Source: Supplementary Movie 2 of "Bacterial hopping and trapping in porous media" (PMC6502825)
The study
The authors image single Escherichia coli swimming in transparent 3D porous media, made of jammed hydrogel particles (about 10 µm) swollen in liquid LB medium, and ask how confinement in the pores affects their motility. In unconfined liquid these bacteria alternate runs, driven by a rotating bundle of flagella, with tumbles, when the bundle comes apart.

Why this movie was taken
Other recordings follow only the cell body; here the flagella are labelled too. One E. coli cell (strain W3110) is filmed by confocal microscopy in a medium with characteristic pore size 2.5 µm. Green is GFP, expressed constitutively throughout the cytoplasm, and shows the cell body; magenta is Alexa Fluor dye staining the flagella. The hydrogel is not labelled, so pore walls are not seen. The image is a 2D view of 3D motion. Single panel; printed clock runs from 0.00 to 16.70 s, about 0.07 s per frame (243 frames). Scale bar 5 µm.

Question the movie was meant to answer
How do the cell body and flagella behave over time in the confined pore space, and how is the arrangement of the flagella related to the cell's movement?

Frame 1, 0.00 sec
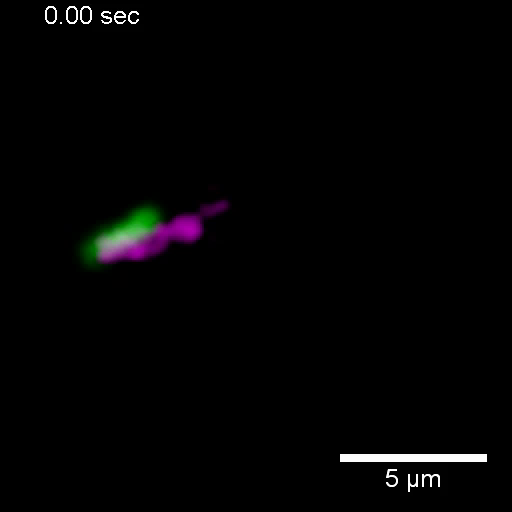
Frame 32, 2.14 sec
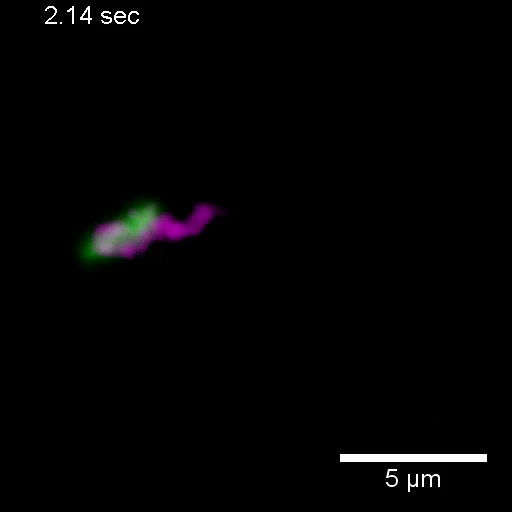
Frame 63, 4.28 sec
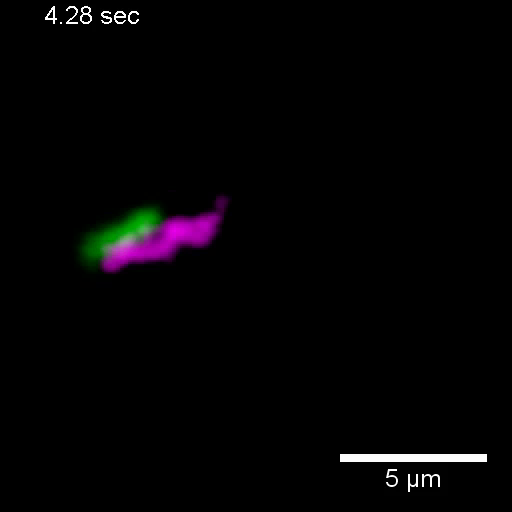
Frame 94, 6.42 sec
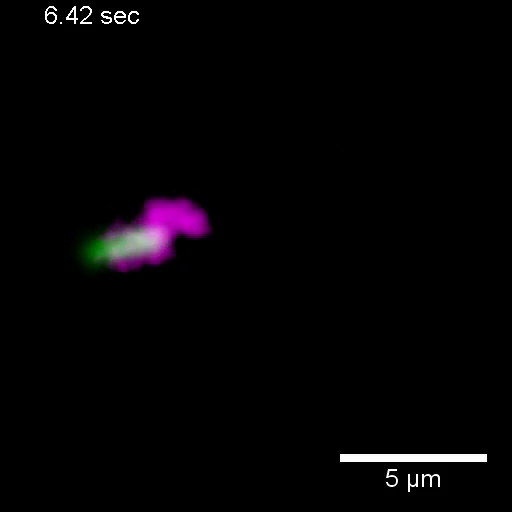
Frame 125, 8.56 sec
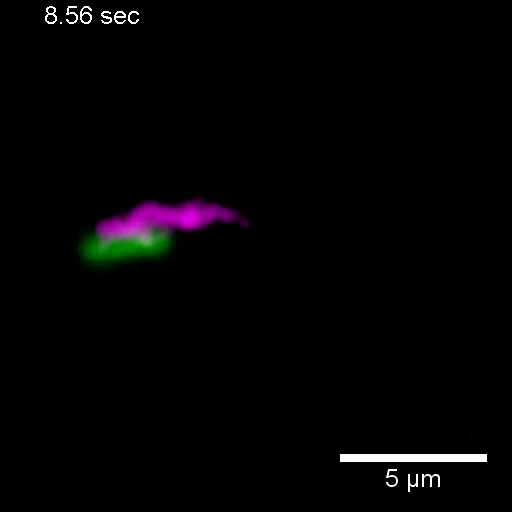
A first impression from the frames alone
The bundle stays mostly gathered for about 16 s while the cell is trapped, with only one clear opening before escape. Frames: filaments trail past the same pole throughout, and the only clear wide opening before release is at about 7.80-8.07 s. Known: free runs last about 1 s, so many tumbles would be expected in 16 s. A sudden rise in load can suppress clockwise rotation for a time (PMC8440544). Inference: trapping may lengthen the time between unbundlings, either because loaded motors switch less or because walls hold filaments together after a motor reverses. Bundled-but-stuck would then be a distinct state, and its lifetime would be set by confinement rather than by the free tumble clock. Switches shorter than 0.07 s could be missed.

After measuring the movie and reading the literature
Trapped bacterium's flagella stay mostly gathered for seconds
One bacterium stuck in a tiny pore kept its propeller filaments mostly gathered for about 16 seconds, as the authors already report, but the bundle opened once halfway through without freeing the cell, and a second trapped cell's bundle split within half a second.

The tests that would decide the interpretation cannot be run: no labelled free-swimming cells, one long trap, and no view of motor direction or load. The only other labelled trapped cell counts partly against it. What follows concerns one cell.

That E. coli cell, caught in a hydrogel pore, keeps its flagella along the body and behind the same pole for almost 16 s, then opens the bundle, re-forms it at the other pole and swims away. The first reader's observation holds. Bundle width detects the escape opening (frames 233-239, z up to 10.2) and one strong earlier event, at 7.8-8.1 s (z 6.6), robust to threshold. A weaker widening at frames 93-95 (z 4.0) falls just short and looks like a thick bundle.

The finding is already the paper's conclusion: bundled for ≈16 s against a 2 s mean and 5 s longest free run, so "confinement can suppress unbundling", with pore exclusion or wall effects as possible causes. Reviewers and authors discussed it too. Hindered unbundling near flat walls was already known.

Whether confinement caused the long bundling remains open. At a 2 s mean run, at most one opening in 15.9 s has P = 0.003, or 0.014 if the weaker widening counts; at 5 s the values are 0.17 and 0.38. In movie 3 the trap lasts only 1.4 s, yet the filaments split at frames 10-12 and 21-22 before release, to a width matching the main movie's opening. That sits badly with the caption's "remain bundled". I therefore lower the confinement reading to 0.4 and cannot separate walls from motors.

One detail is unreported in what I read. Fig. 3d shows nothing between 0 and 15.94 s. After the mid-trap opening, in which a filament passes the leading pole, the bundle re-forms on the same side and trails farther: reach steps from 1.62 to 2.75 µm at frame 118, with body length unchanged. The step survives block permutation (p = 0.006 with coarse blocks, none of 5,000 with fine ones), but magenta signal also rises afterwards, so filaments coming into view remain possible. If real, the record is two spells of about 7.8 s, each still longer than the longest free run. In 2 of 2 labelled cells some opening occurred without release; in the main movie, release came with the bundle moving to the other pole, as in jammed swarm cells.

I score it low: real, but published.

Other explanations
Probabilities are rough and share one total with the best reading (0.4), except item 5.

1. Hidden openings (0.25): motors switch normally, but brief or single-filament departures are missed or held in by walls. For: frames 93-95, excursions at 49 and 141, 0.069 s sampling, and bundle splits in movie 3. Against: the two clear openings last 4-7 frames. Motor direction is not visible.

2. Low-tumbling individual or chosen example (0.2): n = 1; a 5 s mean run makes the record unremarkable (P = 0.17-0.38). Against: no measured free run exceeded 5 s.

3. Load inhibits motor switching (0.1): sudden viscous load makes motors exclusively counterclockwise, recovering within minutes (PMC8440544). Time scale fits. Against: single-motor work; load on this bundle was not measured.

4. Imaging artefact (0.05): no duplicates or sign of a splice, body length constant, 79 µm optical slice.

5. For the mid-trap event alone: body roll brings already splayed filaments into view (0.25). For: magenta total rises afterwards. Against: the reach step lasts 8 s with unchanged body length.

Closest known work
PMC6502825 (source, opened) is the nearest: same cell, same claim, same interpretation. Left as new: only the mid-trap opening and reach step in this cell, and the splits in movie 3.

PMC5082759 (opened): E. coli near flat surfaces; tumbling suppressed in quiescent fluid, attributed to hindered unbundling (citing Molaei et al.). Trajectories, no pores.

PMC8440544 (opened): sudden load makes motors exclusively counterclockwise, adapting within minutes. Single motors.

PMC7326100 (opened): jammed ΔcheY E. coli unbundle, roll filaments to the other pole and re-bundle without motor switching. Resembles the escape here; differs in strain and swarm setting.

PMC13188907 (opened): P. aeruginosa pauses in agar with labelled filaments moving while the body is held.

PMC12205082 (opened): P. putida trapping in agar; different flagellation.

PMC4938119 (opened): E. coli tumbles less in polymer solutions, attributed to viscosity.

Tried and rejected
- Single-frame lateral extent as a detector: frame 128 (141 px) is an outlier that looks like an ordinary bundle.
- Wobble frequency as a roll rate: likely aliased, not significant in frames 1-112 or 119-150.
- Tilt or splice as cause of the reach step: body length constant, frame differences ordinary.
- Movie 3 as a replicate of long bundling: trap too short, and its bundle splits. Its width measure is noisy at low signal; the threshold-80 run failed for lack of signal.

